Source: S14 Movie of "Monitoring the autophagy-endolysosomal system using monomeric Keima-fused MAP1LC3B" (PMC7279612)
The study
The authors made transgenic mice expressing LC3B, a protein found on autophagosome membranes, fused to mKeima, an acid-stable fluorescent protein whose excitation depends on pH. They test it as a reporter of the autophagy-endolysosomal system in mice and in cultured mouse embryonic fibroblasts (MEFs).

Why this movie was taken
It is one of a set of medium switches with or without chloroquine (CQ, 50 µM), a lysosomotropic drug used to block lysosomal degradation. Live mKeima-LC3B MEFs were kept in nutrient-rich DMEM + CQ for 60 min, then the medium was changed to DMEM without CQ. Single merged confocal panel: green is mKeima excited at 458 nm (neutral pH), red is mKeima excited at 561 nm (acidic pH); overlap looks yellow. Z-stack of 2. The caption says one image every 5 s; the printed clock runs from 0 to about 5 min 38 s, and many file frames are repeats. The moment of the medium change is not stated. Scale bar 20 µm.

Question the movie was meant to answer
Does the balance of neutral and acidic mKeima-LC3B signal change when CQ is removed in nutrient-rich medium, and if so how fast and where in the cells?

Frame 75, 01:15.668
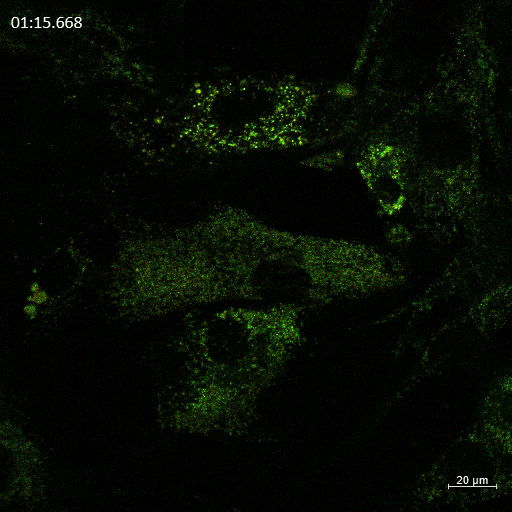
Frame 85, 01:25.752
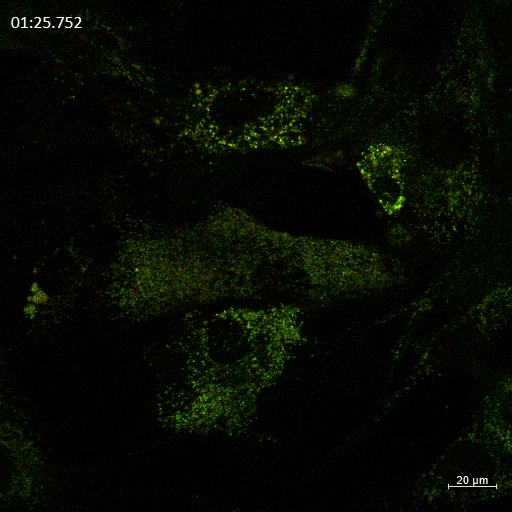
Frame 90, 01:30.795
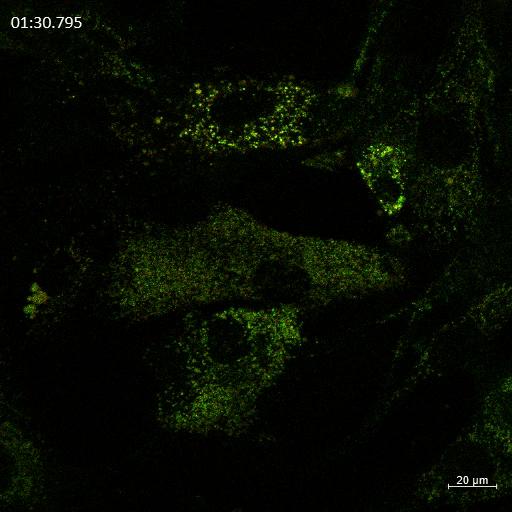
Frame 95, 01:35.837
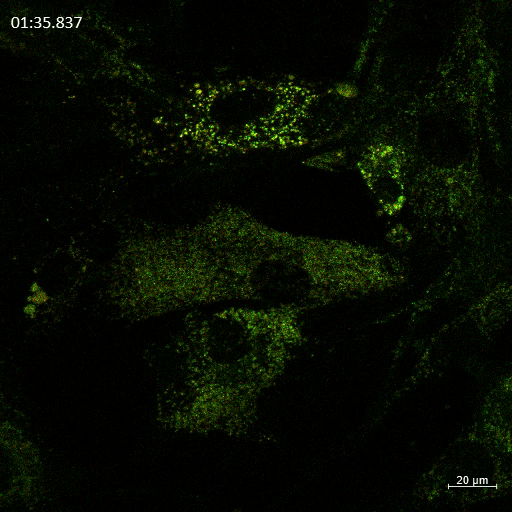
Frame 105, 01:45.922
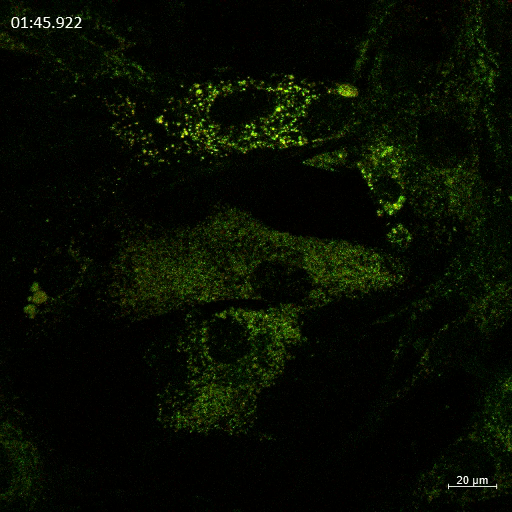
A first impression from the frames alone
The acidic shift after the probable washout is shared by puncta and diffuse cytoplasm, and no purely acidic vesicles emerge. Seen: the 561/458 balance is flat for about 50 s. It is above its starting value by 1:25 and creeps up until past four minutes, ending about 26% up in the crowded cell's puncta and about 30% up in the diffuse cell's cytoplasm. Established: V-ATPase recovery confined to lysosomes should split the puncta into acidic and neutral classes and leave free cytosolic reporter nearly unchanged. Inference: the shift mostly reports something common to the whole cell. Candidates are a fall in cytosolic pH after loss of a weak base, a different pH or CO2 level in the new medium, or many small unresolved vesicles. Loss of the cytosolic share of a 50 µM base looks small against normal cytosolic buffering, so its size is itself a puzzle. The file does not record the switch time, and focus ends slightly different from the start.

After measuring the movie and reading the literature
Drug washout shifts dots and smooth signal together
In one movie of mouse fibroblasts, washing off chloroquine made a pH-sensitive LC3 reporter look about a quarter more acidic by nearly the same factor in bright dots and in smooth cytoplasm, and three other media-switch movies also changed dots and smooth areas alike, so the colour change alone does not show that individual vesicles re-acidified.

Chloroquine is a weak base that collects in acidic compartments and neutralises them. This movie asks what an LC3-linked pH reporter does when the drug is removed in rich medium. Two tests that would settle the cause, a drug-to-drug sham change and an independent cytosolic pH sensor, are not in the set, so cause and compartment remain untested.

What the first reader saw is there. The acidic/neutral ratio rises in 7 of 7 cytoplasmic areas of this one field, by x1.18 to x1.29. Smooth and granular tiles rise equally, x1.237 and x1.240, and 0 of 807 late puncta pass a ratio of 1.5, although the same detector finds many in S10 and S15. Several things count against a clean reading: a dip at 60-70 s with refocusing, a changed focal plane, a rise in a debris-like body, a larger rise in brighter tiles, and scattered nuclear values.

The rise is larger than in two comparison changes, one field each: DMEM to DMEM, x1.04, and a change that keeps the drug but goes to EBSS, x1.03. In the diffuse cell red rises while green falls, which simple dimming or bleaching of both would not give. A focus contribution is possible.

The sharing is not peculiar to washout. In 3 of 3 other movies with large shifts, dots and smooth areas change by similar factors. In S7, puncta with little or much LysoTracker have equal ratios. Nor did dots split into classes in S15, where acidification was strong, so the missing split says little.

I favour, at about 45%, LC3-bearing compartments spread below resolution. The diffuse cell has lasting fine texture, its ratio matches the crowded cell and its nucleus is mostly dark; the EBSS response is absent with drug present. The main rival, about 30%, is pH on the cytosolic side, for which S7 is the best evidence. The first reader's puzzle, too little base, leaves out the much larger trapped pool. So 'common to the whole cell' is supported as a description, but not as proof of a cytosolic pH fall.

The paper plots the whole-field ratio in Fig 9E, with a small rise that levels off, and reads it as vesicle lumen pH. The nearest other paper opened reports that ammonia from glutamine raises lysosomal pH uniformly, with LC3 puncta in MEFs responding within a minute. Weak-base reversal is ordinary. What is left as new is a caution: in the four large or moderate shifts examined, this reporter's colour did not separate dots from smooth signal.

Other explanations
1. Cytosolic-side pH sensed by the whole pool, including LC3 on outer membrane faces (about 30%). For: S7 evidence above. The first reader's objection that 50 µM is too small counts only the cytosolic share; the lysosomally trapped base is far larger (established knowledge; its effect on cytosolic pH here is inference). Against: CQ blocks the EBSS shift (one movie, essentially one large cell); haze and some dim nuclei respond less (S15 haze x1.84 against x2.7-2.9 in cytoplasm; S10 haze and two dim nuclei x0.59-0.69 against x0.31-0.40), though black clipping and autofluorescence could do this; the Airyscan statement. Untested: no sensor.
2. Focus or chromatic offset as a main part (about 12%). For: changed focal plane, dip at the change, and a rise in the debris-like body. Against: S1 also dims and returns to x1.04; red and green move oppositely; sharpness returns to baseline in diffuse and lower cells.
3. Medium pH/CO2 or handling (about 8%). Against: S1 and S16 nearly flat. But S16 goes to EBSS, so the proper sham is missing.
4. Bleaching or display scaling (about 5%). Against: flat first 50 s, and late ratios flat in S1 and S16.
5. V-ATPase recovery in lysosomes only, with an unchanged smooth pool: not supported, because smooth areas move equally. But the two-class split also fails under strong acidification in S15 (IQR 0.39->0.44, one peak), so 'no split' does not discriminate.

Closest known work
Nearest: PMC7279612 (source, opened). Same movie and whole-field ratio in Fig 9E; left as new is only the comparison of dots, smooth signal and LysoTracker classes, and the caution that follows.
Nearest other paper: PMC9819001 (opened by keyword). Gln raises lysosomal pH uniformly in the cell through ammonia, and pHluorin-mKate2-LC3 puncta in MEFs respond within 1 min. Same: uniform, fast weak-base effect. Differs: no CQ washout, no diffuse pool.
PMC8205096 (opened by keyword): lysosomal pH sensor, CQ neutralises; no washout passage returned.
PMC10411645 (opened by keyword): partial reacidification during prolonged CQ, not washout.
PMC7900406 (opened by keyword): review of CQ and compartment pH; no CQ washout measurement in passages returned.
PMC7822940 (abstract only): Keima as pH reporter in entotic vacuoles.
Eight searches found no report of equal mKeima-LC3 shift in dots and diffuse signal; titles and abstracts only.

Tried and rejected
Nuclei as a free-reporter control: dim, blurred and clipped; five nuclei scatter x1.07-1.71. Two-class test on puncta: negative here and in S15, so it cannot separate models. Debris as inert reference: it rises as well, and may belong to a dim cell. LysoTracker classes in S7: blue in a three-colour merge may include bleed-through or mark nearly all vesicles, so equality is suggestive only. Colour at 60-90 s: set aside because of the focus event.

